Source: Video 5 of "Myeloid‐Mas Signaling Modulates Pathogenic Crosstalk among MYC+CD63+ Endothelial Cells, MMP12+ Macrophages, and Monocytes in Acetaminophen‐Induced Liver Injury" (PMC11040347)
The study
The authors injure mouse liver with an overdose of acetaminophen (APAP) and study how the receptor Mas, especially in myeloid cells, affects the cells of the injured liver, using sequencing, tissue staining and intravital imaging.

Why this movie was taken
To view monocytes and CD63+ endothelial cells (ECs) in a living, anaesthetised LysMcre Mas1f/f mouse (Mas1 deleted in myeloid cells) given APAP. Antibodies injected into the tail vein label CD31 (blue, endothelial cells), Ly6C (red, monocytes) and CD63 (green). The movie opens with a title card and set-up drawing. Later, two 3D boxes appear to show the same volume, the left one with dotted outlines; a plot at far left traces two cell distances (#1, #2; the methods describe centroid distances between monocytes and CD63+ ECs). DAOSLIMIT light-field microscopy, one volume about every 20 or 30 s (which is not stated). The plot axis starts at 24 h, apparently after APAP; the clock ends at 25:06:40. Scale bar 30 µm. Videos 5 and 6 share this staining; the number comes from the file caption.

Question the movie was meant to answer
How do Ly6C+ monocytes move and position themselves relative to CD63+ ECs over about an hour?

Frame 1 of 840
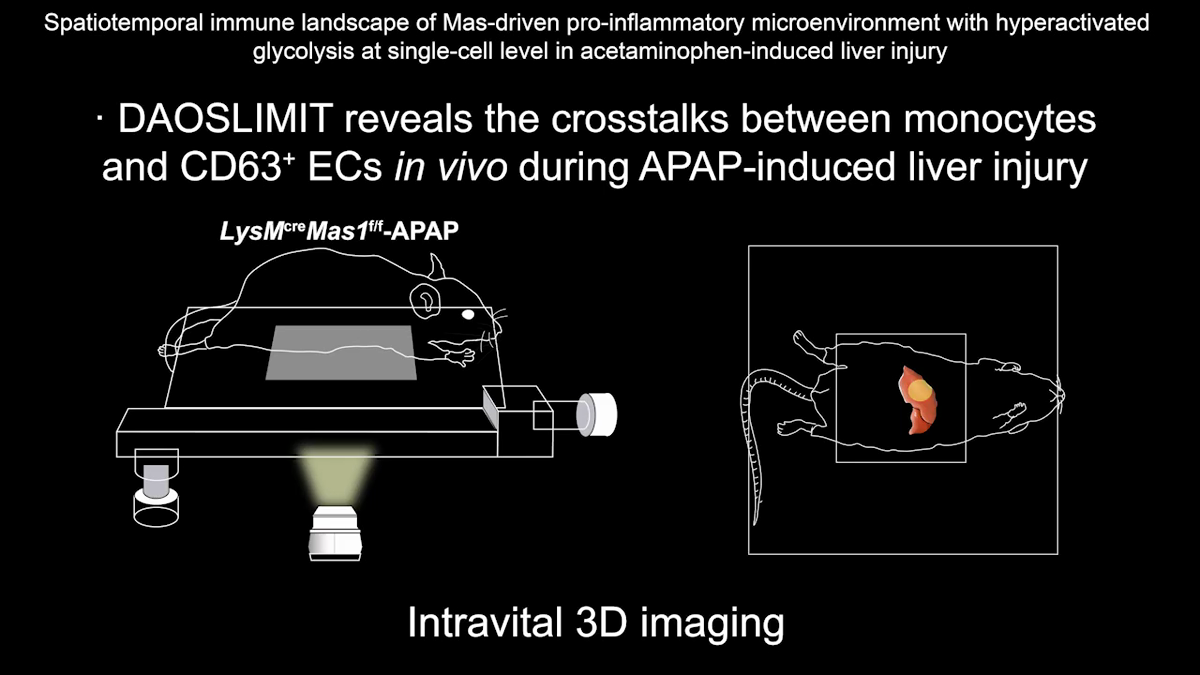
The system is the blood-vessel lining of a living mouse liver, and the monocytes that reach it, about a day after acetaminophen overdose. Normally, blood percolates between plates of hepatocytes through sinusoids lined by thin, fenestrated endothelial cells. In overdose, hepatocytes near the central veins, rich in CYP2E1, convert the drug to NAPQI, exhaust their glutathione and die. In other studies, signals from this necrosis draw Ly6C+ monocytes from the blood, largely through CCL2-CCR2, and many later become macrophages that clear debris and support repair.

Endothelial cells help decide where monocytes stop. CD63 is a tetraspanin of late endosomes and Weibel-Palade bodies; in other endothelia it reaches the surface on exocytosis and supports P-selectin-dependent leukocyte capture. Because the antibodies enter through the blood, CD63 signal here probably reports mainly blood-accessible protein, perhaps on activated endothelium.

The experiment asks whether monocytes pass, patrol or linger beside CD63+ endothelial cells when myeloid cells lack Mas. LysM-Cre deletion can be incomplete in Ly6C+ monocytes, and one genotype alone cannot show what Mas does.

No cells are visible yet: the card names a LysMcre Mas1f/f mouse given APAP and draws its liver imaged from below, so monocyte behaviour and the extent of injury remain unknown.

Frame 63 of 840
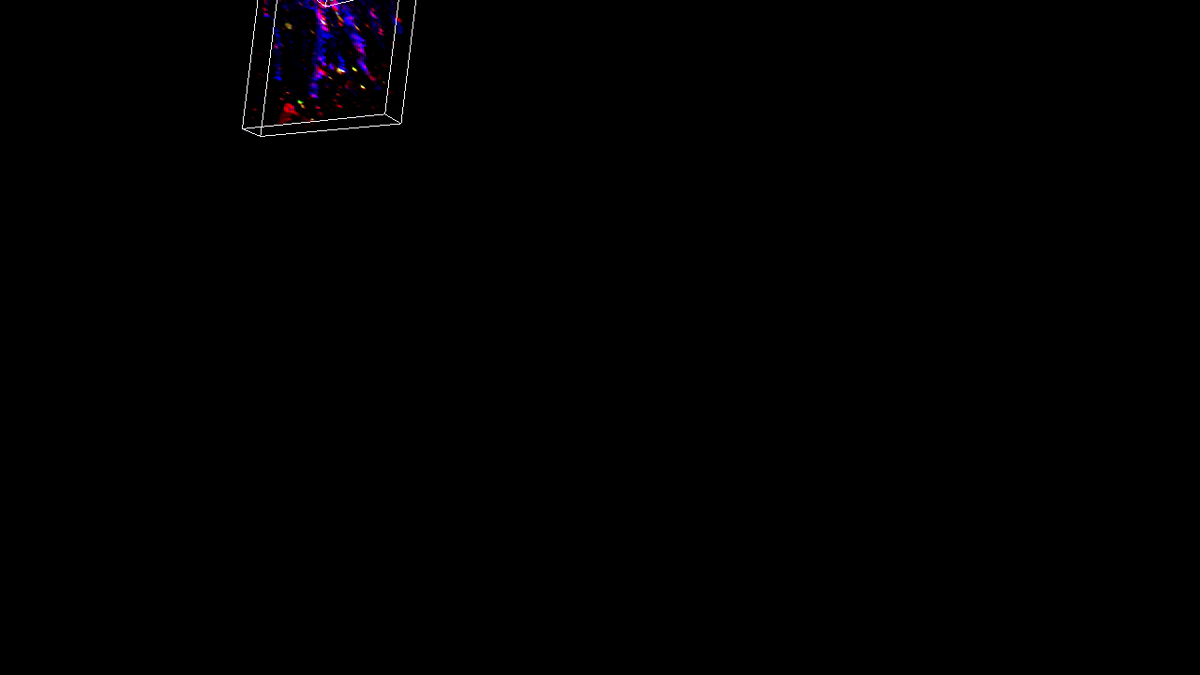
The injured liver's vessels already hold many Ly6C+ cells, so by this time recruitment from the blood is probably well under way, although no healthy liver is shown for comparison. CD31 marks elongated, partly branching endothelial segments, as expected of sinusoids. The dark spaces between them probably hold unlabelled hepatocytes, but could also include poorly perfused or necrotic tissue that the antibodies did not reach.

Ly6C appears as scattered compact spots, consistent with individual monocytes, and as longer stretches overlapping CD31. Ly6C alone does not prove a monocyte, since neutrophils and some T cells in blood carry it (PMC5742122), and neutrophils also fill this injury at 24 hours (PMC5451509). The longer stretches could be cells flattened against the wall, but some mouse endothelial cells also carry Ly6C. CD63 is confined to small, sparse spots, so accessible CD63 looks patchy rather than uniform along the endothelium. Several spots coincide with Ly6C, which could mean contact, cells at different depths lining up, or CD63 on leukocytes or platelets themselves.

This first, partial view of the volume cannot yet show whether any monocyte is moving or held.

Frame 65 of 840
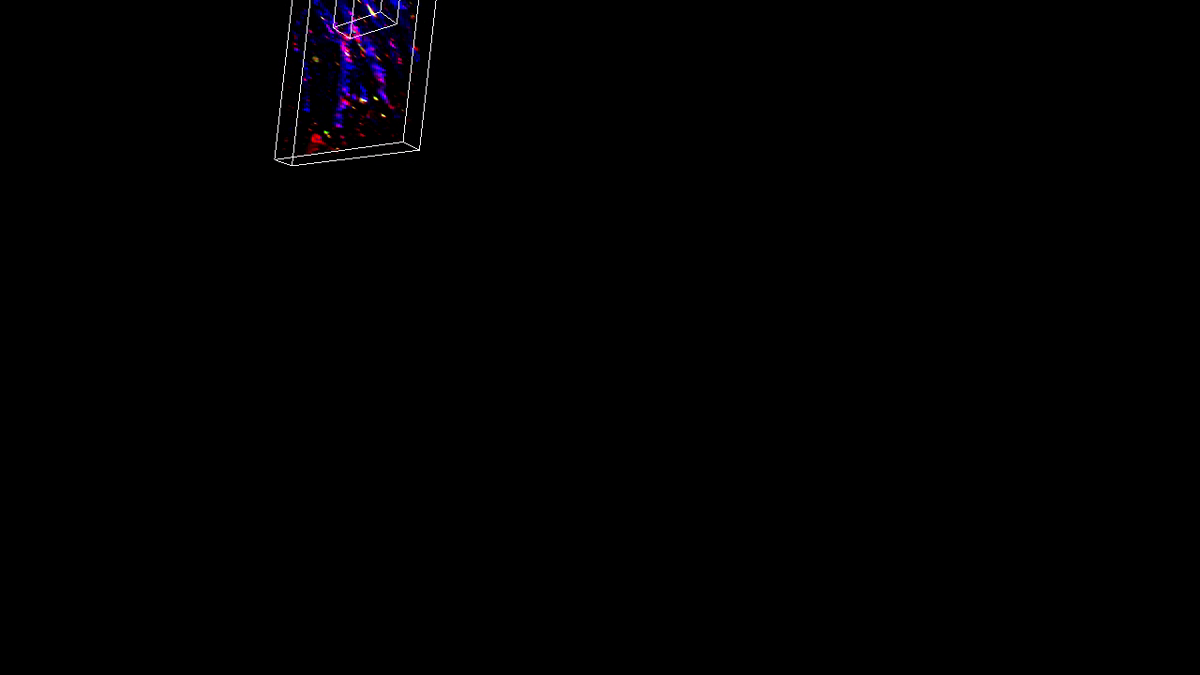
The monocytes and endothelium did not visibly change. Ly6C+ cells, CD31+ segments and CD63+ spots keep the same arrangement relative to one another while the whole rendered volume shifts together, so this is the display moving and not cells migrating. It may well be a single time point, so unchanged positions are not evidence that monocytes are arrested.

More of the tissue is now in view, and Ly6C+ cells are spread unevenly. Most are scattered as small separate spots, but one broader Ly6C patch lies at the edge of the volume with little CD31 overlapping it. It could be several monocytes gathered together, perhaps in a wider vessel or at a site of damage, or a larger Ly6C+ structure cut off by the edge.

A small box now marks part of the vessel network, probably the area chosen for following monocytes beside CD63+ endothelium. What happens there may not represent the rest of the liver.

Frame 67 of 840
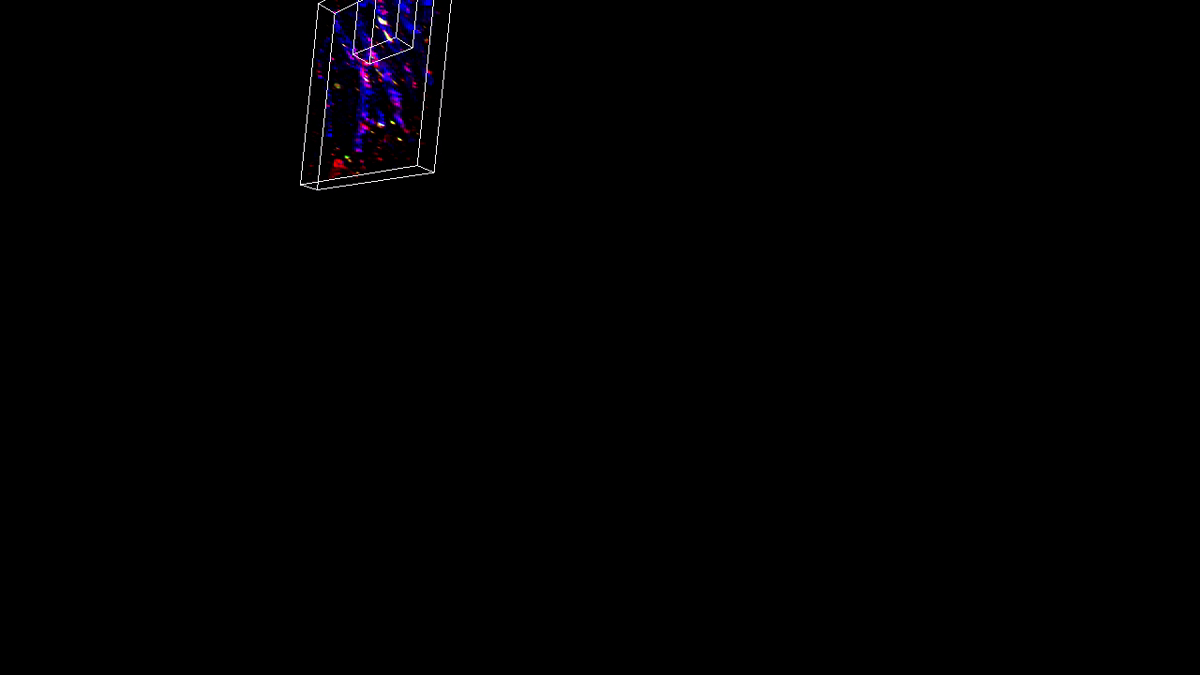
The cells again did not visibly change: Ly6C+ cells, CD31+ segments and CD63+ spots keep their relative positions as the whole volume slides further into view, so this still says nothing about monocyte movement or arrest.

More of the boxed stretch of vessel is now visible, and it contains bright elongated spots where CD63 and Ly6C overlap, in places with CD31 as well. A monocyte pressed against CD63+ endothelium would look like this, but so would cells stacked at different depths, or one cell carrying several of these markers.

Elsewhere, many CD63 spots overlap Ly6C with little CD31, and one spot beside the broad Ly6C patch shows mainly CD63. Weak CD31 does not exclude endothelium, since sinusoidal cells often carry little of it at their surface. Platelets or Kupffer cells that captured antibody could also give such spots, so CD63 alone does not identify an endothelial cell here.

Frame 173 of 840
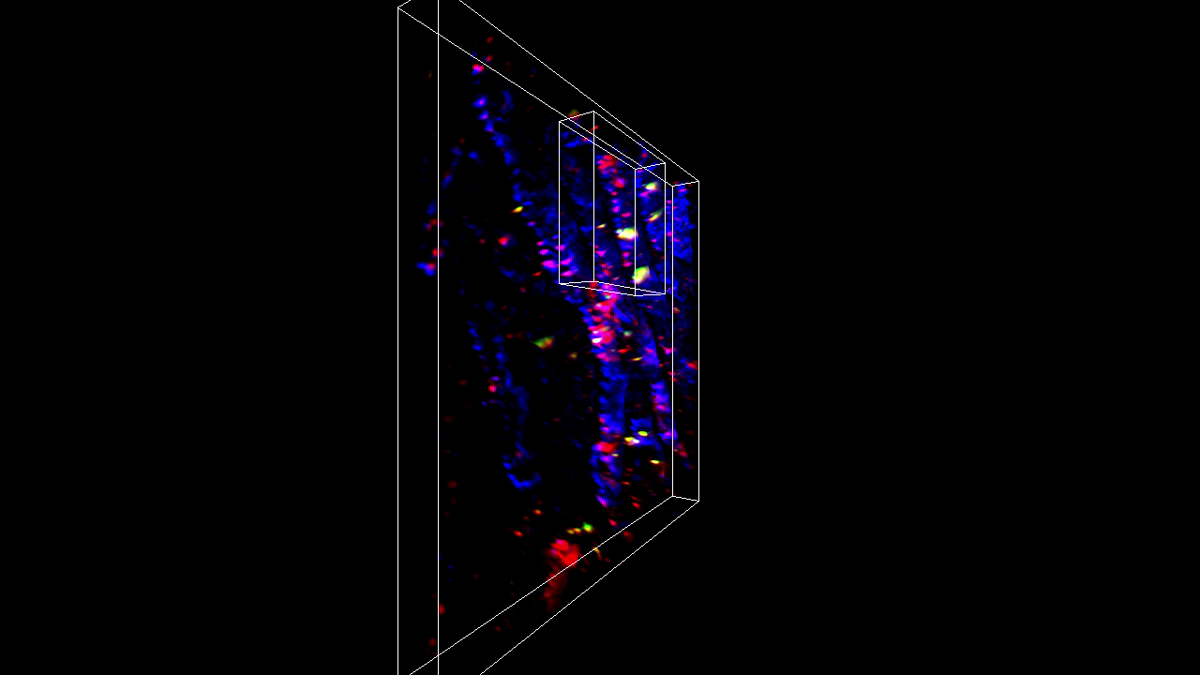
The cells show no visible movement: the whole volume turns while Ly6C+ cells, CD31+ vessels and CD63+ spots hold the same arrangement. The turn does reveal how they are organised in depth. Seen face-on, the CD31+ endothelium forms roughly parallel, branching channels, as expected of sinusoids, and Ly6C+ cells line some much more densely than others. They crowd most along one central channel near its fork, just outside the small box. Local adhesion or chemokine cues, or slowed flow, could hold monocytes there, but the flow direction is unknown.

The largest CD63+ spots in the box stay overlapped with Ly6C from several angles, including nearly edge-on. This weakens my earlier suggestion of cells merely stacked at different depths, although spots stretched in depth could still blur neighbours together. Close monocyte-endothelium contact fits, but so do one cell carrying both markers and autofluorescent debris, since some spots show all three signals. The broad Ly6C patch still has little CD31 with it.

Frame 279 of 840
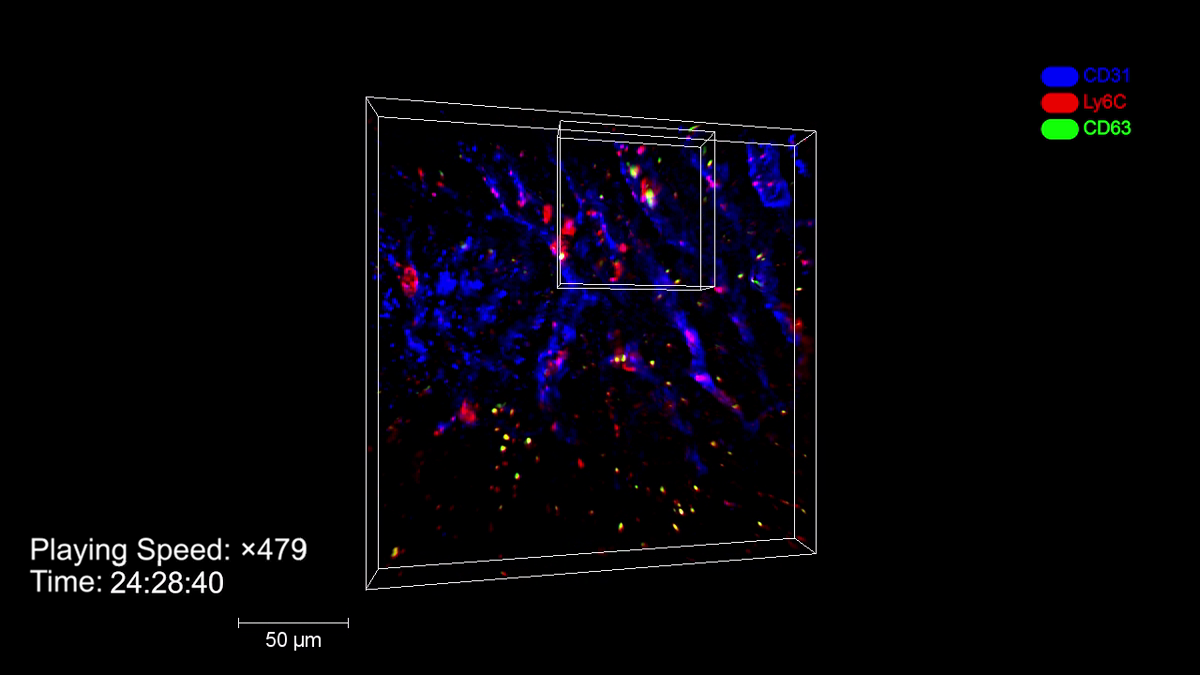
Time is now running, and over about 28 minutes the Ly6C+ cells rearrange locally while many stay in the same vascular neighbourhood. Around the central fork, a thin lining of Ly6C signal gives way to fewer, rounder bodies, some apparently spread off the main CD31+ channel. Monocytes crawling, rounding up or being replaced from the blood could do this. However, the vessels slide together relative to the box, carrying this group into it, and the tissue plane probably shifts in depth, so part of the change may be cells entering view.

Inside the box, a Ly6C+ body that began farther along the same vessel comes against the two large CD63+ bodies within about ten minutes. Ly6C signal then stays with them, more prominently beside the lower one at the end. Meanwhile the two CD63+ bodies close from about 23 to 13 µm. This favours approach and lasting association over brief passage, though tissue drift also carries the CD63+ bodies toward the Ly6C+ one.

CD31 fragments appear in a formerly dark area, either endothelium entering view or late antibody access. Numerous tiny CD63+Ly6C+ spots also appear away from clear vessels. They look too small for whole monocytes, so platelets, vesicles or autofluorescent debris are possible.

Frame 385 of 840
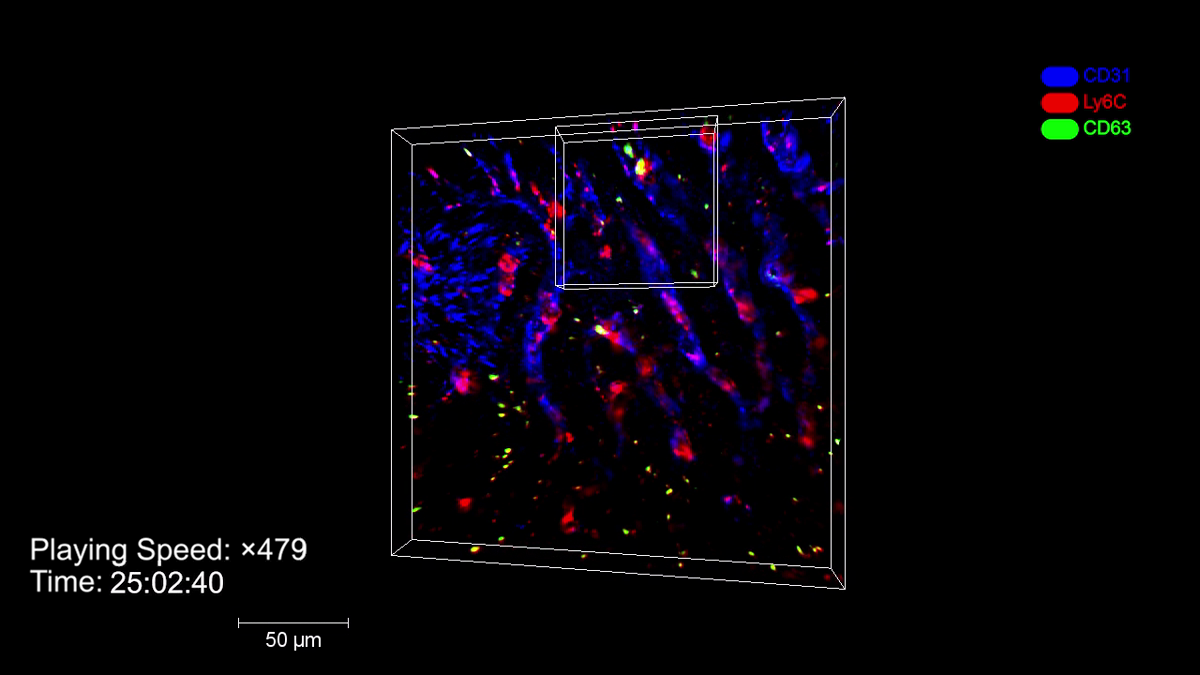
Ly6C+ monocytes keep company with CD63+ bodies while the wider monocyte population redistributes. Over these 34 minutes the CD63+ pair in the box stays together and Ly6C signal remains beside it, fading and brightening but strongly overlapping the lower body at the end. Below the box, a second CD63+ body becomes prominent and keeps a Ly6C+ cell against it, although that cell's outline and side of contact change. Adhesion with local crawling would fit, but so would one cell carrying both markers.

The scattered CD31 fragments have become a dense, ordered patch of short parallel streaks, bordered by a curved vessel. This resembles the wall of a larger vein, so tissue entering view now seems likelier than late antibody access; central or portal origin is unknown. A Ly6C+ cell appears over this patch by about 24:46 and remains at its margin. More rounded Ly6C+ bodies also occupy the sinusoids below, through continued recruitment, the depth shift, or both.

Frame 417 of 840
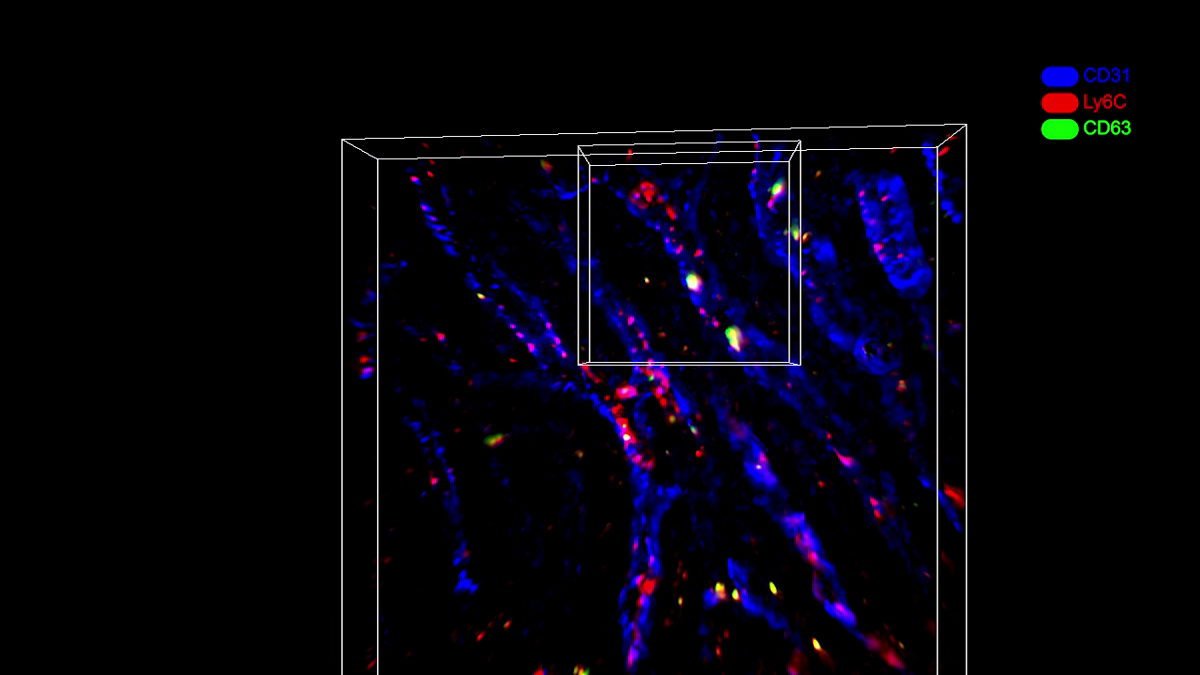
During the last four recorded minutes, Ly6C+ cells keep changing shape without leaving their neighbourhoods. Ly6C signal stays against the lower CD63+ body in the box, though the strong overlap loosens into side-by-side contact. The Ly6C+ cell on the CD63+ body below the box spreads into an arc, and another in the box lengthens. These changes suit adherent monocytes reshaping or crawling locally, although small depth shifts could mimic them.

After 25:06:40 the vessels and monocytes abruptly return to their opening arrangement, with Ly6C+ cells again lining the central fork and the vein-like patch gone. This is a return to the first time point before the box is enlarged, not cells moving back.

Set side by side, small Ly6C beads along the sinusoids have given way to larger bodies by the end. The CD63+ pair in the box is also much closer together, about 9 µm apart at the end against 23 µm at the start. They are the same two bodies throughout, so tissue deformation or their own movement has brought them together.

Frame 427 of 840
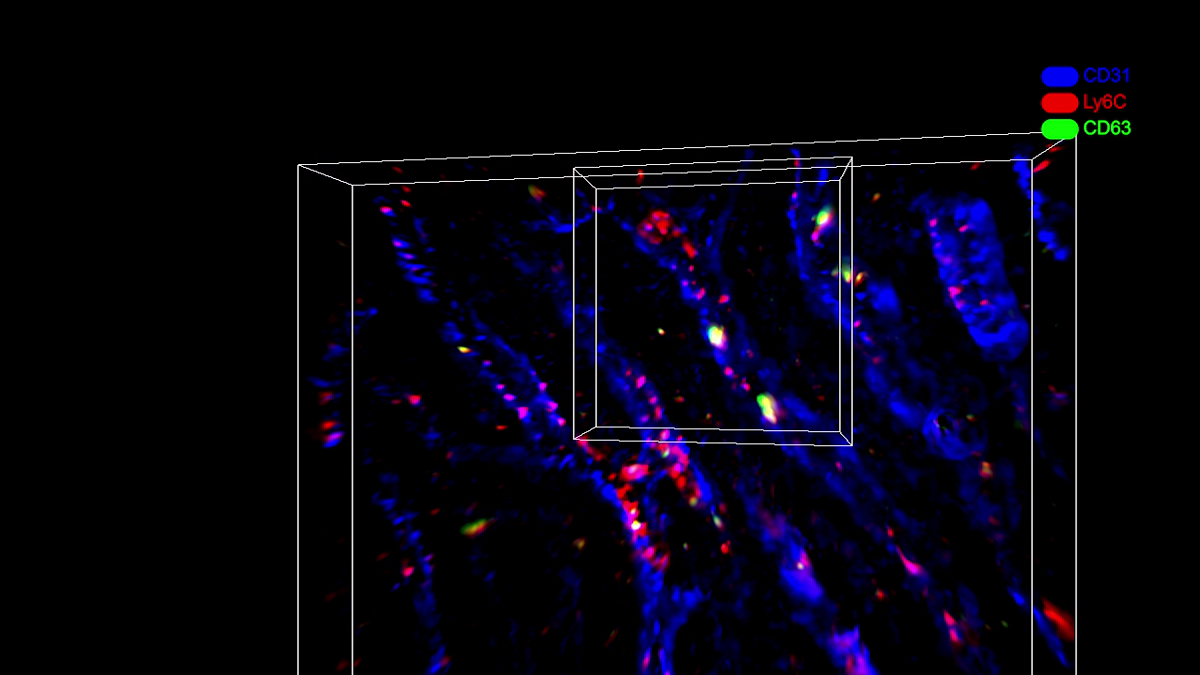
The monocytes and endothelium did not visibly change: the view only enlarges and tilts while every Ly6C+ cell, CD31+ channel and CD63+ body keeps its neighbours, as expected of one held time point.

The closer view does show how the markers sit together at the start of the recording. Along one sinusoid in the box, small Ly6C+ beads line the wall between two CD63+ bodies. The upper body overlaps Ly6C almost completely. The lower has a CD63-rich side with mixed signal on the other, and a third body, on the neighbouring vessel, has Ly6C extending from one end. The offset signals fit a monocyte partly overlying CD63+ endothelium, but a single cell with unevenly distributed markers would look similar. The fully overlapped body leaves one double-positive cell more plausible.

At least three CD63+ bodies lie in or at the edge of the box. The two on this sinusoid are the ones that ended as the close pair, because the body on the neighbouring vessel slid out of the box as the tissue drifted.

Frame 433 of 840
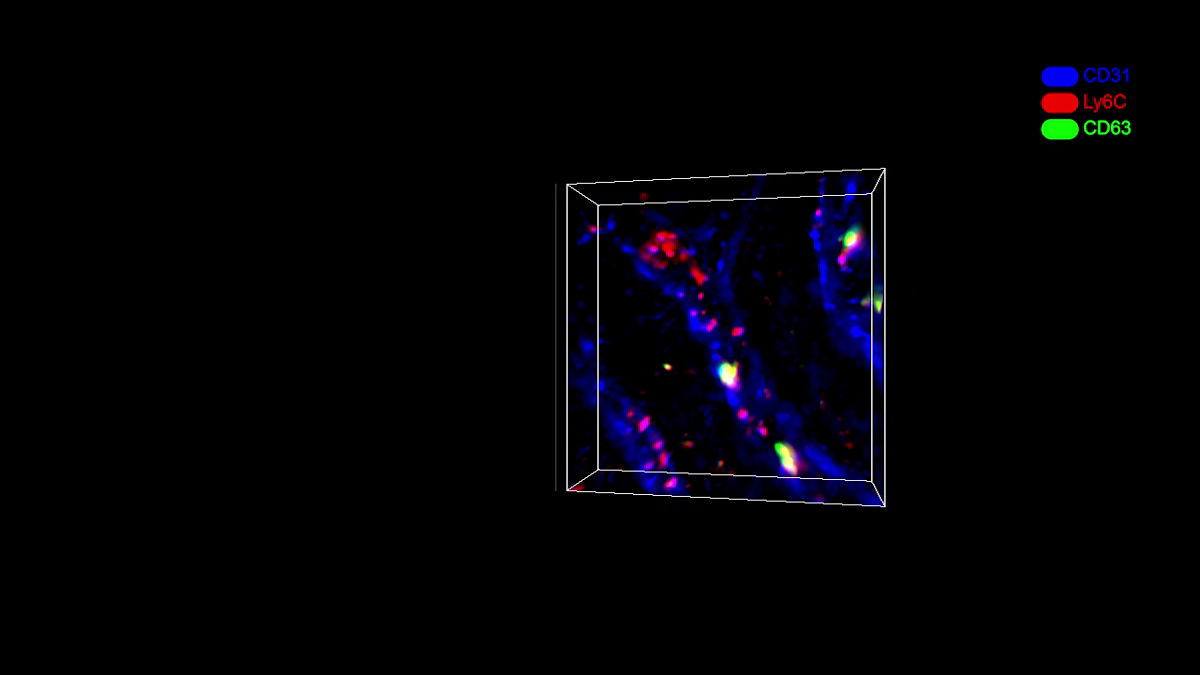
The monocytes and endothelium did not visibly change. The surrounding tissue is cut away and the boxed volume enlarged, while the Ly6C+ cells, CD31+ channels and CD63+ bodies inside keep the same arrangement, so this still appears to be the opening time point.

What remains is a small group of neighbouring sinusoids. The Ly6C-rich central fork is now excluded, so any distances measured here would describe a selected site. At one end of the middle sinusoid, Ly6C patches form a ring-like cluster about 8-10 µm across. That is the size of one monocyte labelled around its rim rather than several gathered together, although overlapping cells cannot be excluded. The Ly6C beads between there and the CD63+ bodies are much narrower than the CD31+ band. A monocyte nearly fills a typical sinusoid, so these beads may be parts of flattened cells, Ly6C patches on endothelium, or fragments, rather than whole monocytes as I first assumed.

A further CD63+ body lies at the box edge, separated by the crop from its neighbouring Ly6C+CD63+ spot.

